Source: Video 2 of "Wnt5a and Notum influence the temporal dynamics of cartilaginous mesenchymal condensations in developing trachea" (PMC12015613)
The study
The authors use mouse mutants, explant culture and gene expression analysis to test what Wnt5a (a non-canonical Wnt ligand) and Notum (a secreted enzyme that de-acylates Wnt ligands) do in the mesenchyme that forms tracheal cartilage.

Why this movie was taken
It is one of four explant movies (vehicle DMSO, ABC99, KN93, JNK inhibitor). This one is the ABC99 treatment (Notum inhibitor, 25 µM). Larynx-trachea-lung tissue from an E12.5 Sox9KIeGFP embryo is grown at an air-liquid interface. Green is endogenous Sox9-eGFP; the paper reports Sox9 in tracheal chondroblasts and distal lung epithelium. Single panel, EVOS M7000 microscope. The methods state recording overnight between 24 and 42 h of culture; no clock or scale bar is visible in the two frames seen, and the frame interval is not given. In the last frame an arrow marks the site the authors refer to when discussing condensations (Sox9-GFP+ aggregates that become segmented), and an asterisk marks the lung.

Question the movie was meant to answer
How are Sox9-GFP+ cells in the trachea arranged over time in culture with the Notum inhibitor, and what happens in the lung?

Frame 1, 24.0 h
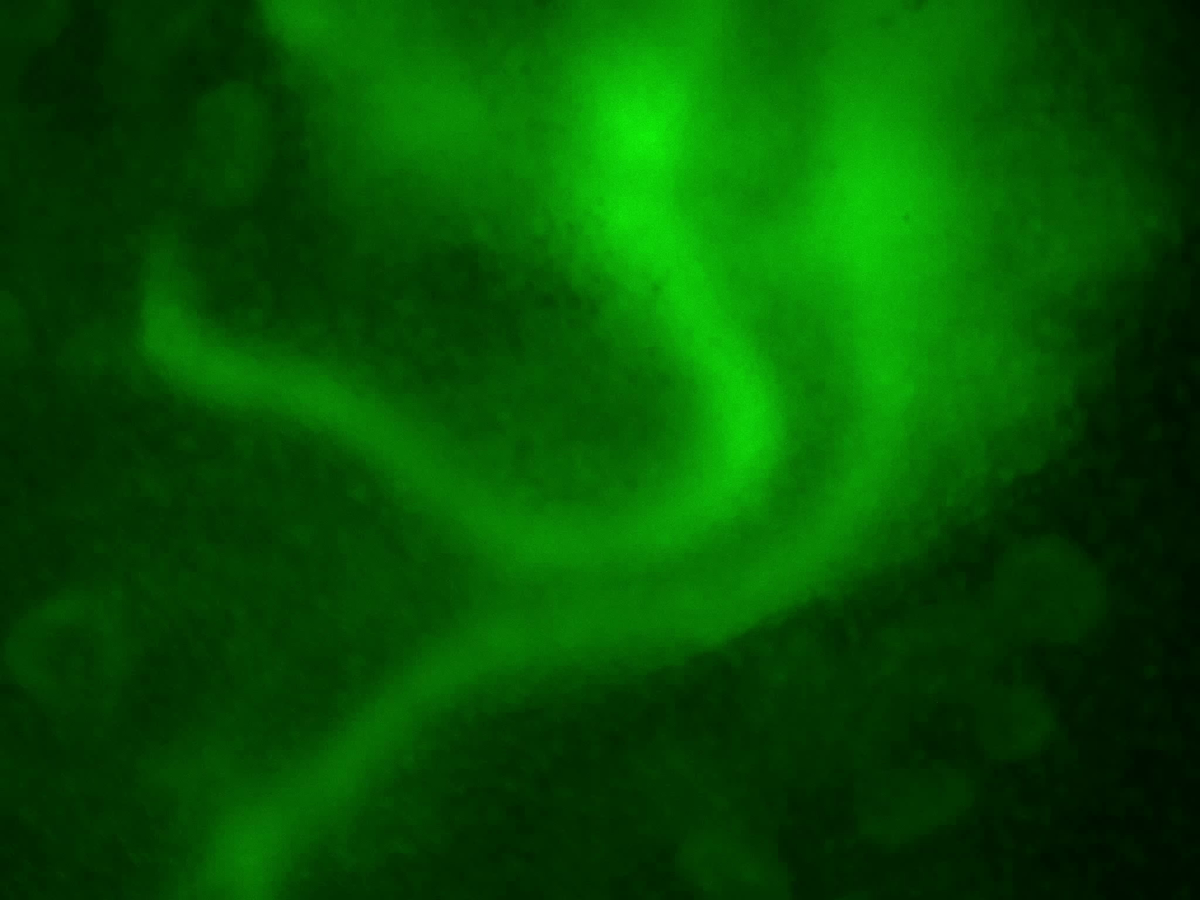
In this explant, the E12.5 mouse airway is building its cartilage: mesenchymal cells around the ventrolateral trachea express Sox9, the transcription factor that commits them to chondrogenesis. Normally this continuous chondroblast population aggregates and splits into periodic condensations, the precursors of the C-shaped cartilages that hold the airway open. Other mouse work indicates that epithelial Wnt ligands induce Notum in the mesenchyme, and that Notum strips the ligands' acyl group, limiting Wnt signaling as negative feedback. ABC99 should remove that brake; the experiment asks whether Sox9+ cells still segment.

After 24 h in culture, the chondroblasts have not visibly segmented. Sox9-eGFP runs as two smooth, uninterrupted bands along the curved trachea, with no regular bright-dim alternation even in the close-up. The bands probably mark the two sides of the chondrogenic mesenchyme; they part where the airway appears to divide, one following each main bronchus. Reporter is stronger toward the larynx, where laryngeal cartilage primordia probably contribute, although thicker tissue would also brighten this widefield image. Faint rounded or ring-shaped profiles beside the airway are probably lung buds, whose distal epithelium expresses Sox9. Without a control here, the unsegmented state cannot yet be attributed to ABC99.

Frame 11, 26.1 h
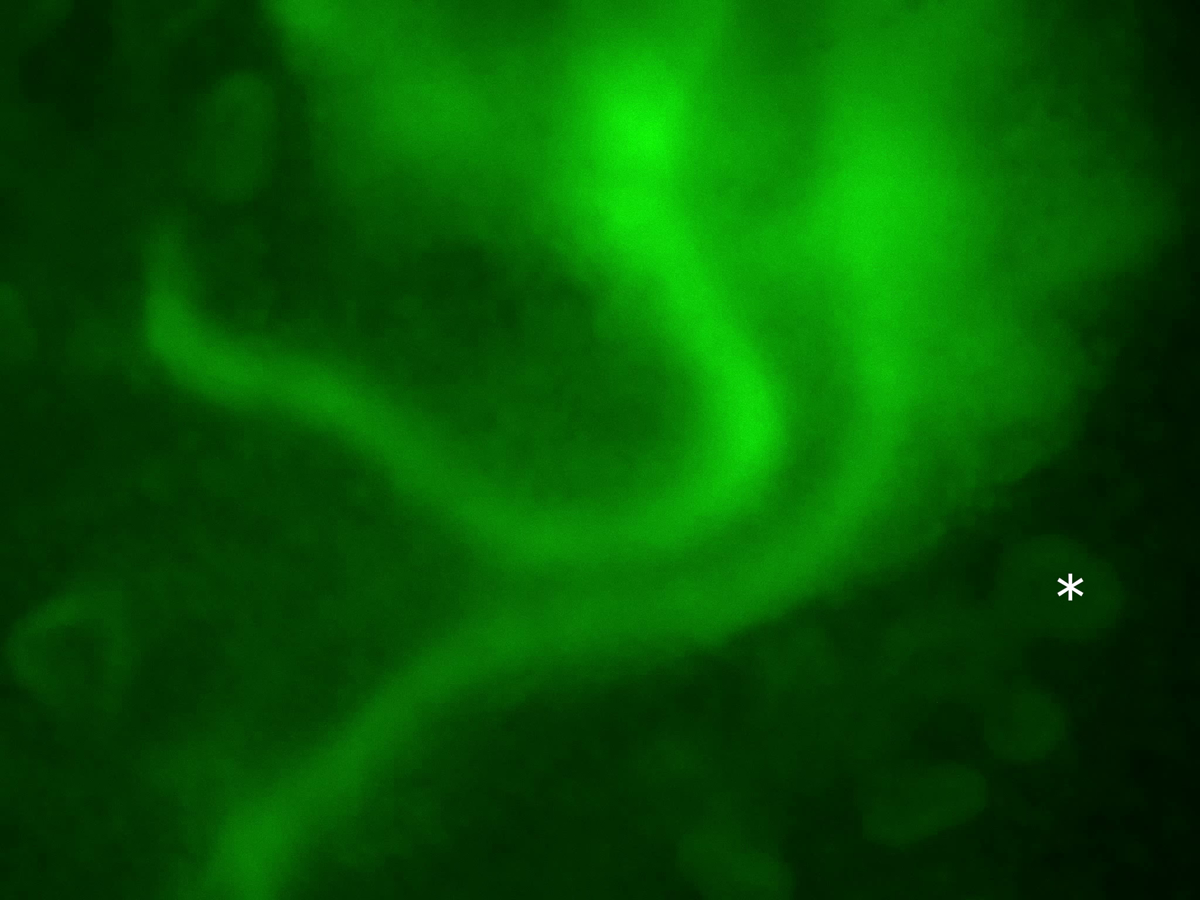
The tracheal chondroblasts remain one continuous population: over these two hours both Sox9-eGFP bands keep their course and smooth outline, and no regularly spaced aggregates or Sox9-poor gaps appear between larynx and bronchi. The slightly crisper band edges are no evidence of compaction, since the loss of grain across the whole field points to a focus change. Either the cells have not yet begun sorting into condensations, or unrestrained Wnt signaling is delaying them; this interval cannot separate the two.

The lung is the more active part. The asterisk confirms the rounded profiles beside the trachea as lung. The marked bud and its neighbour sit slightly farther from the airway, and the ring-shaped profile on the opposite side has become more angular, almost triangular. The Sox9+ distal epithelium is probably still growing, and a flattening, widening tip would fit early branching, though no cleft is visible.

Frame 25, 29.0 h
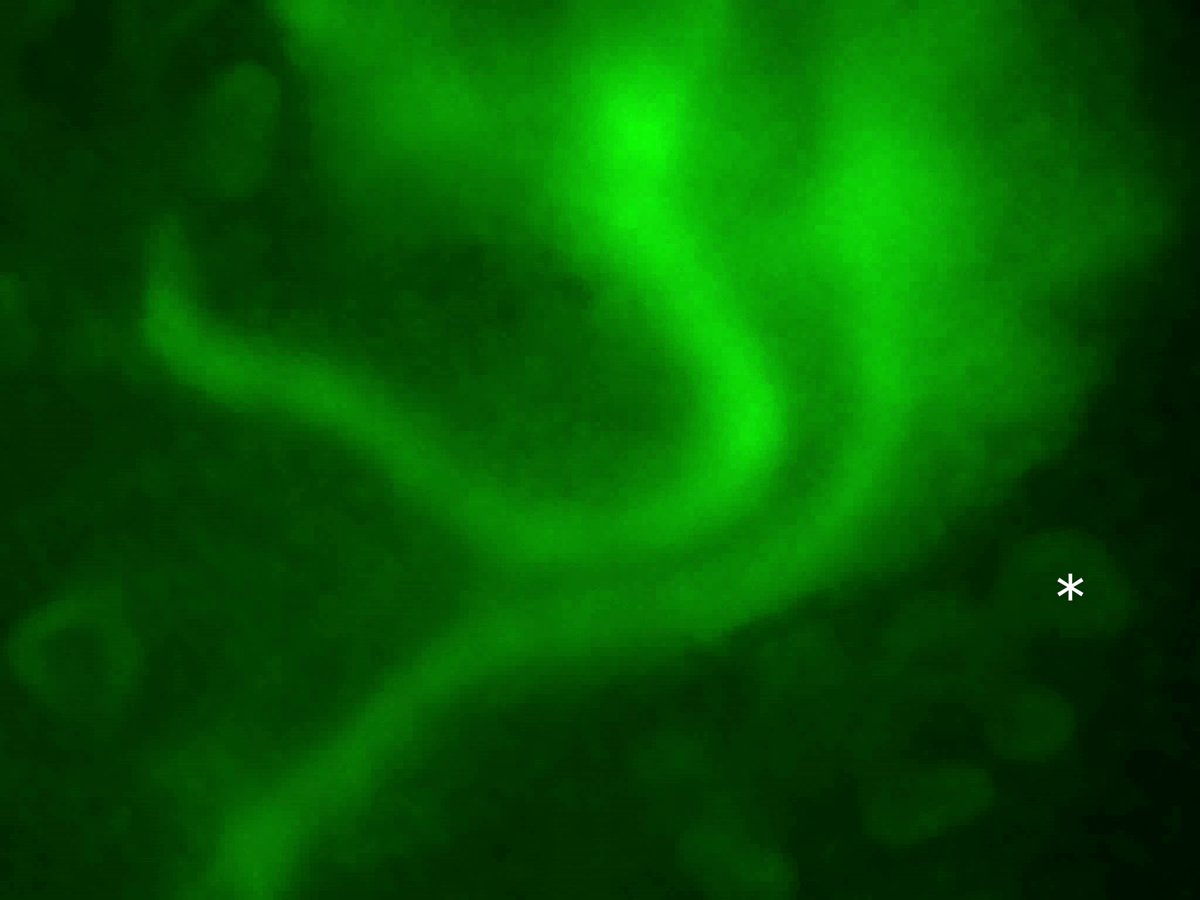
The lung keeps growing while the tracheal chondroblasts hold their arrangement. The marked bud and its neighbours reach slightly farther outward, and the ring-shaped bud on the opposite side has broadened, its rim still enclosing a darker center that is probably the lumen. This gradual expansion fits Sox9+ distal epithelium proliferating, perhaps helped by luminal fluid pressure; in other lung work, mesenchymal Fgf10 sustains such tips. No bud has clearly split. The growth also shows that the explant is alive, so general tissue failure is an unlikely reason for the quiet trachea.

There, both Sox9-eGFP bands stay continuous, with no repeating aggregates or gaps. The inner band is somewhat brighter at its bend, but one broad bright stretch is not a periodic pattern, and could reflect reporter accumulation, tissue thickness or the slightly sharper focus. The chondroblasts thus retain Sox9 reporter signal without visibly segmenting. Excess Wnt activity might be holding back their sorting, but a normal delay remains possible.

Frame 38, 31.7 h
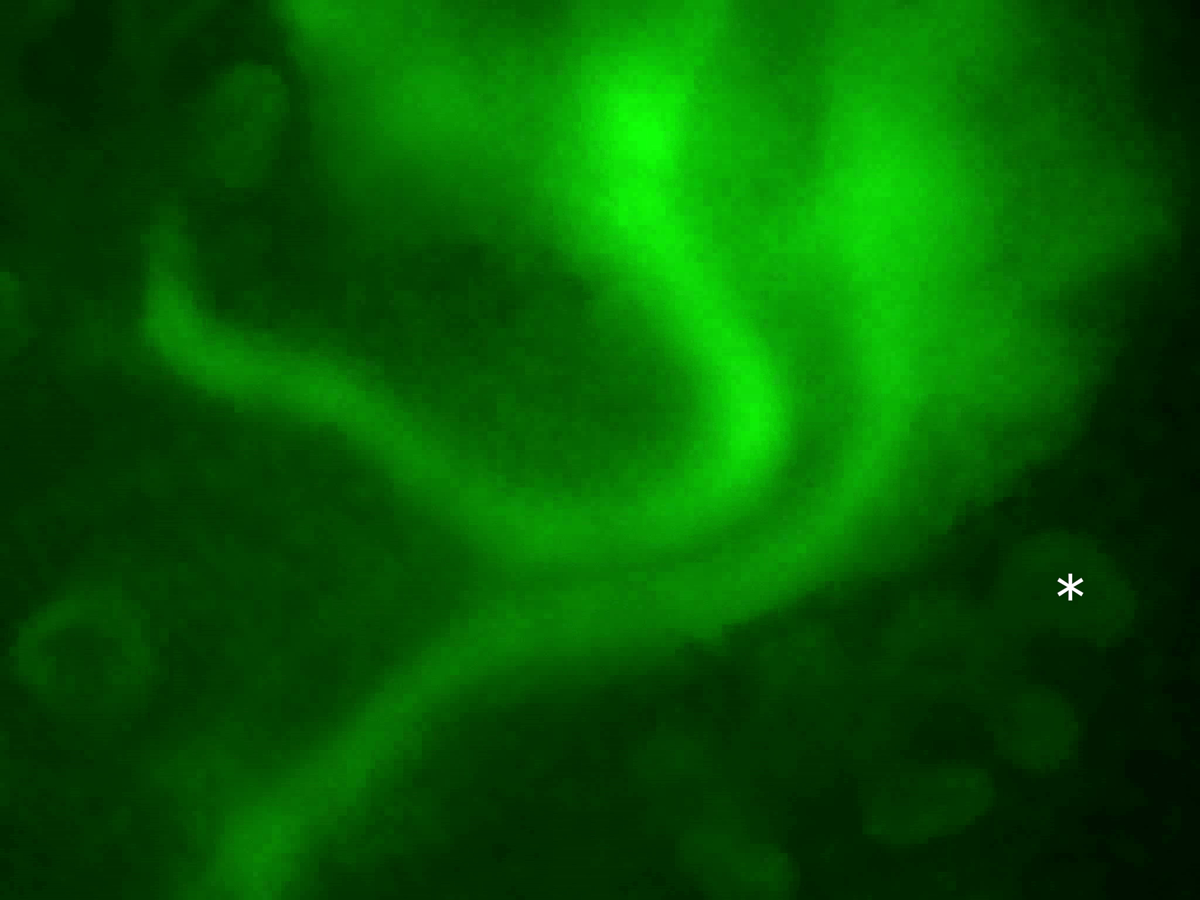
The tracheal chondroblasts are still one continuous Sox9+ population. Between larynx and bronchi, neither band has developed repeating aggregates or Sox9-poor gaps. The bright stretch at the inner band's bend persists as a single broad zone, without splitting or gaining bright neighbours, so it is unlikely to be the first of a condensation series. Sustained reporter signal suggests the cells keep their chondrogenic identity, although stable eGFP could outlast a modest fall in Sox9 transcription. In the companion DMSO explant, the authors mark the start of condensation at 30 h, and its bands begin to look uneven at about this stage. The ABC99 explant is therefore beginning to fall behind, as expected if Notum inhibition affects how the cells sort rather than whether they express Sox9, though a small difference in embryo stage could do the same.

Lung growth is modest. The ring-shaped bud is slightly wider and rounder, its Sox9+ rim enclosing a less distinct lumen, while buds near the asterisk barely move. The angular outline I earlier linked to early branching has not become a cleft, which weakens that reading; simple epithelial expansion, or a different optical section through the bud, explains it as well.

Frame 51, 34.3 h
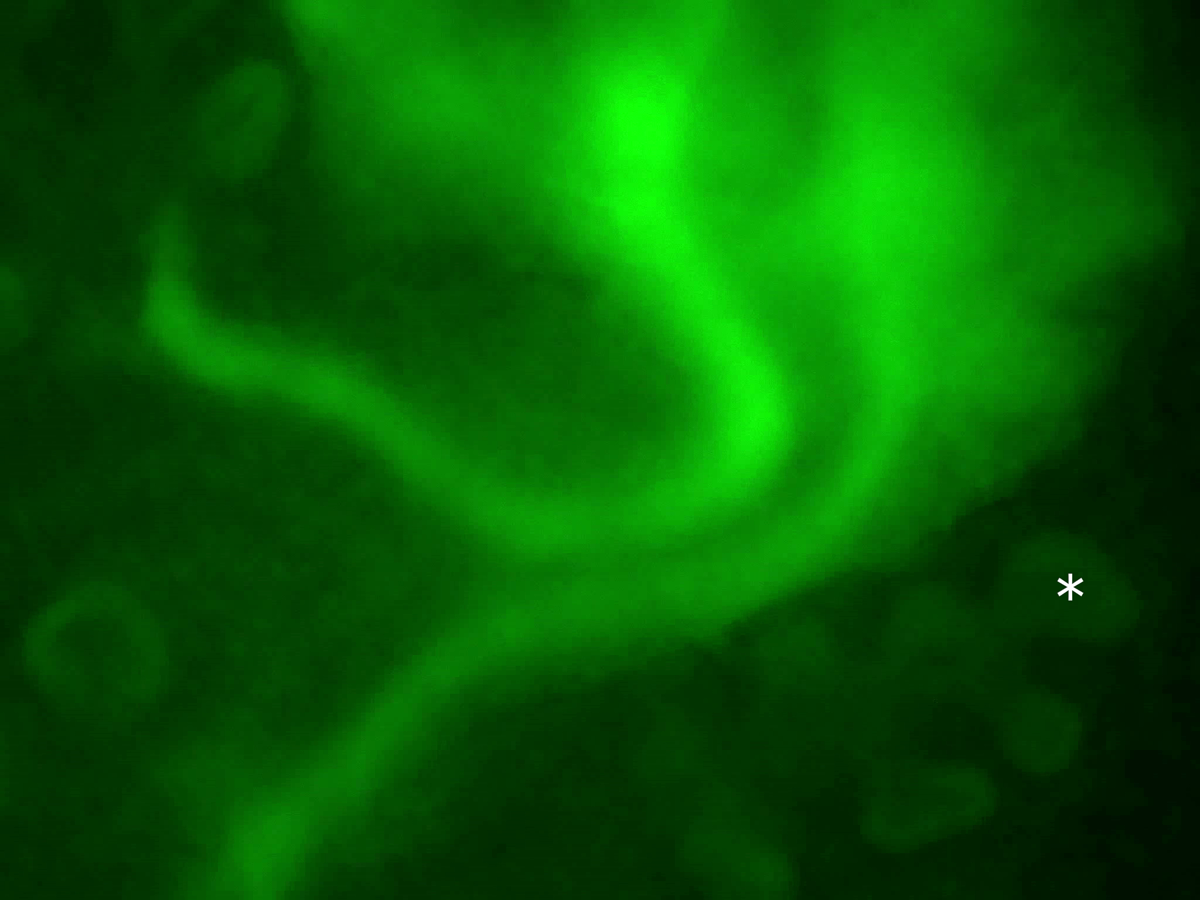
The chondroblasts have gone about ten hours of recording without segmenting, while they keep accumulating reporter. Since 24 h the Sox9-eGFP bands have brightened by roughly a tenth to a fifth, steadily from view to view, whereas the lung buds near the asterisk and the dark surround hardly change. A focus or exposure change should not single out the airway this way, so the rise probably reflects continued Sox9 expression in the chondrogenic mesenchyme; in vivo, this kind of reporter rises in the condensations between E12.5 and E13.5 (PMC7642454). Yet both bands stay continuous from larynx to bronchi, and the inner band's bend is still one broad bright zone. A condensing population should pull cells into clusters and leave Sox9-poor gaps; the DMSO explant at the same point already shows bright swellings along one band. This fits a patterning block or delay under Notum inhibition, with Sox9 expression spared.

In the lung, several buds now look hollow: the ring-shaped bud, an elongated bud below the asterisk and one beside the opposite bronchus show Sox9+ rims around darker centers. Luminal fluid may be distending them, but their simultaneous clearing suggests sharper focus contributes. The ring-shaped bud shifts slightly toward the airway without obvious enlargement, so lung tissue is probably repositioning; no bud splits.

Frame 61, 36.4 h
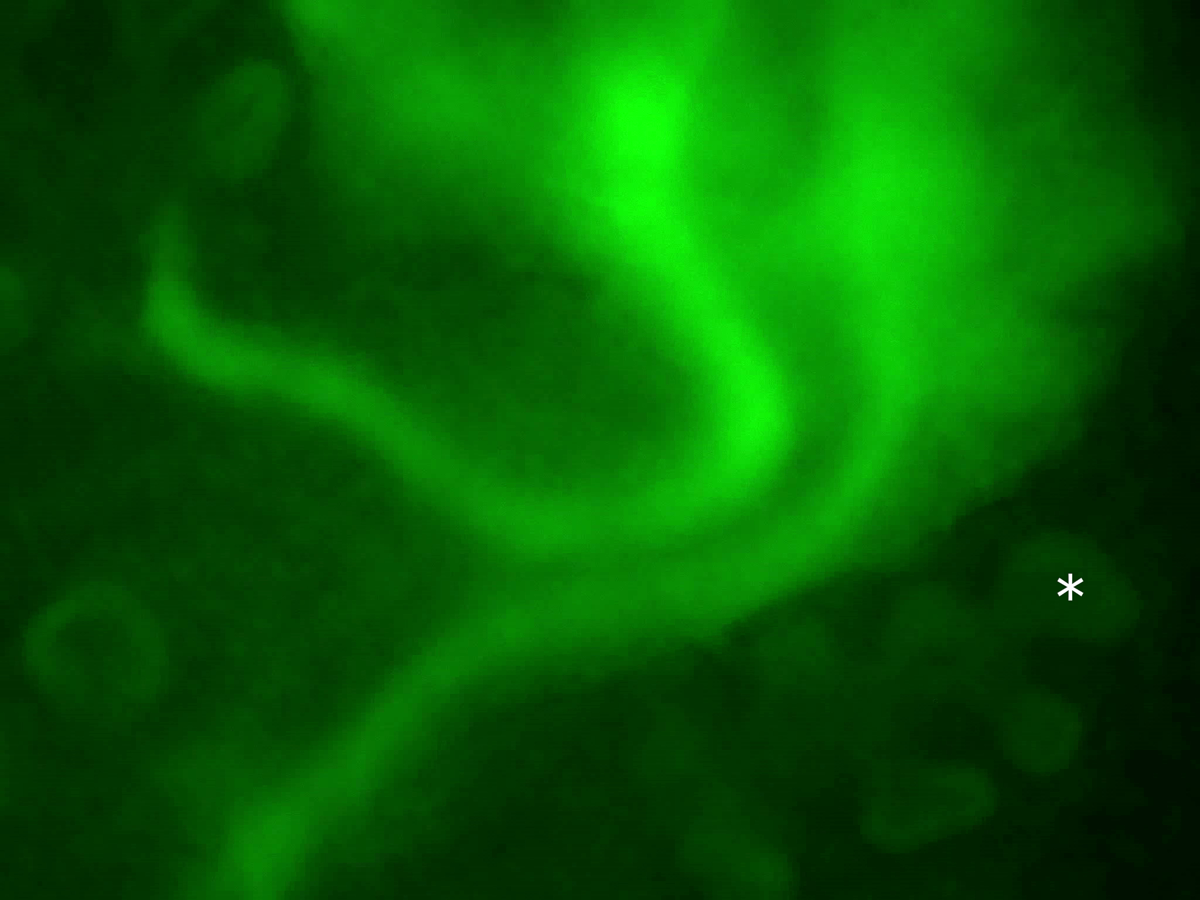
Nothing can be said about the chondroblasts or the lung in this interval, because the movie is holding the 34.3 h image. Every band and bud lies exactly where it was, although both had been moving steadily for ten hours, and living tissue would not stop everywhere at once. The stillness is therefore neither a pause in bud growth nor further evidence that the trachea fails to segment.

The biology still rests on the earlier views: Sox9+ mesenchyme kept in two continuous bands while its reporter rose and the lung buds moved outward. The gap matters, because it covers hours in which the DMSO explant continues to sharpen its bright swellings. A brief clustering in the ABC99 explant during these hours would not be seen.

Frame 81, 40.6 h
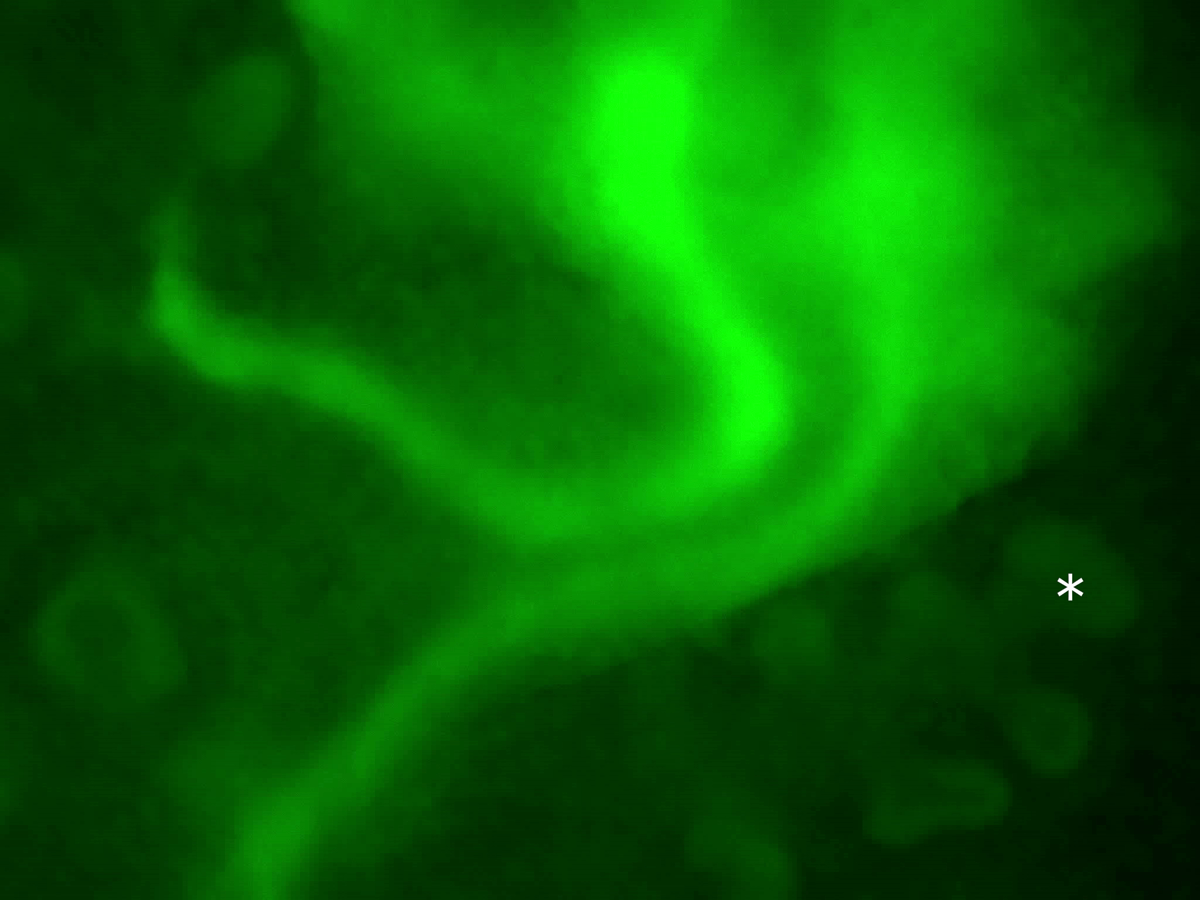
The explant has stayed alive and kept developing out of sight, since this is the first new view after the held 34.3 h image. Below the asterisk, the elongated bud is about a tenth longer with a shallow waist, and its rounder neighbour sits farther from the airway. This fits continued extension of the Sox9+ distal epithelium; the waist could be early remodeling, but no bud has split. The ring-shaped bud shifts toward the airway and becomes angular again, more like repositioning than growth. The bands near the bifurcation have moved about as far as their earlier drift predicts for a six-hour gap, which supports reading this as a later time.

The tracheal chondroblasts have still not segmented. Sox9-eGFP is brighter along the airway than in most lung buds, continuing the earlier rise, so reporter is probably still accumulating in the chondrogenic mesenchyme, although a small increase in background haze adds to it. Saturation toward the larynx could hide fine gaps there. The unsaturated bronchial stretches are unbroken; they carry only shallow bright and dim stretches, partly present from the start, and lack the rows of distinct swellings seen in the DMSO explant at this point. Chondrogenic identity thus appears to persist without clear periodic sorting, consistent with Notum inhibition blocking or delaying condensation.

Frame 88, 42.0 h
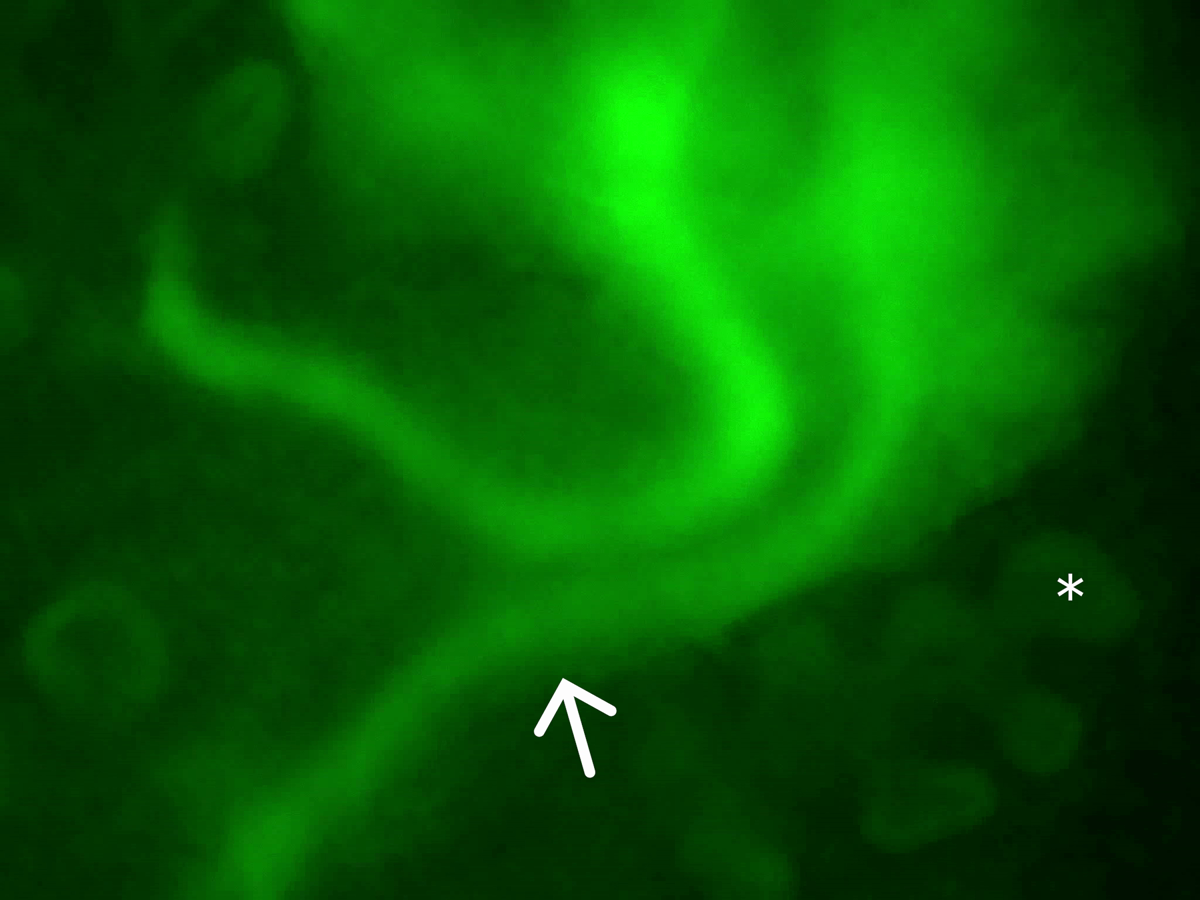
The last new view of the chondroblasts, at 41.4 h, still shows an unsegmented Sox9+ population. Both bands run on from larynx to bronchi without separate aggregates, and the stretch the authors mark with their arrow, where the outer band turns toward a bronchus, is continuous. The lung buds hold the shapes reached at 40.6 h, the elongated one still long and waisted, and none has split.

The picture at 42.0 h then returns to the 34.3 h tissue: each band and bud is back in its earlier place and at its earlier brightness, with only the arrow added. The apparent dimming, bud shortening and rounding are therefore not loss of reporter or retraction, and this picture shows the arrowed site as it was hours before.

In the DMSO explant the bands are beaded by this stage and their swellings go on sharpening afterward. Sox9 expression without clear segmentation thus fits Notum inhibition disrupting condensation. Block cannot be told from delay, because the ABC99 explant is not shown after 41.4 h.

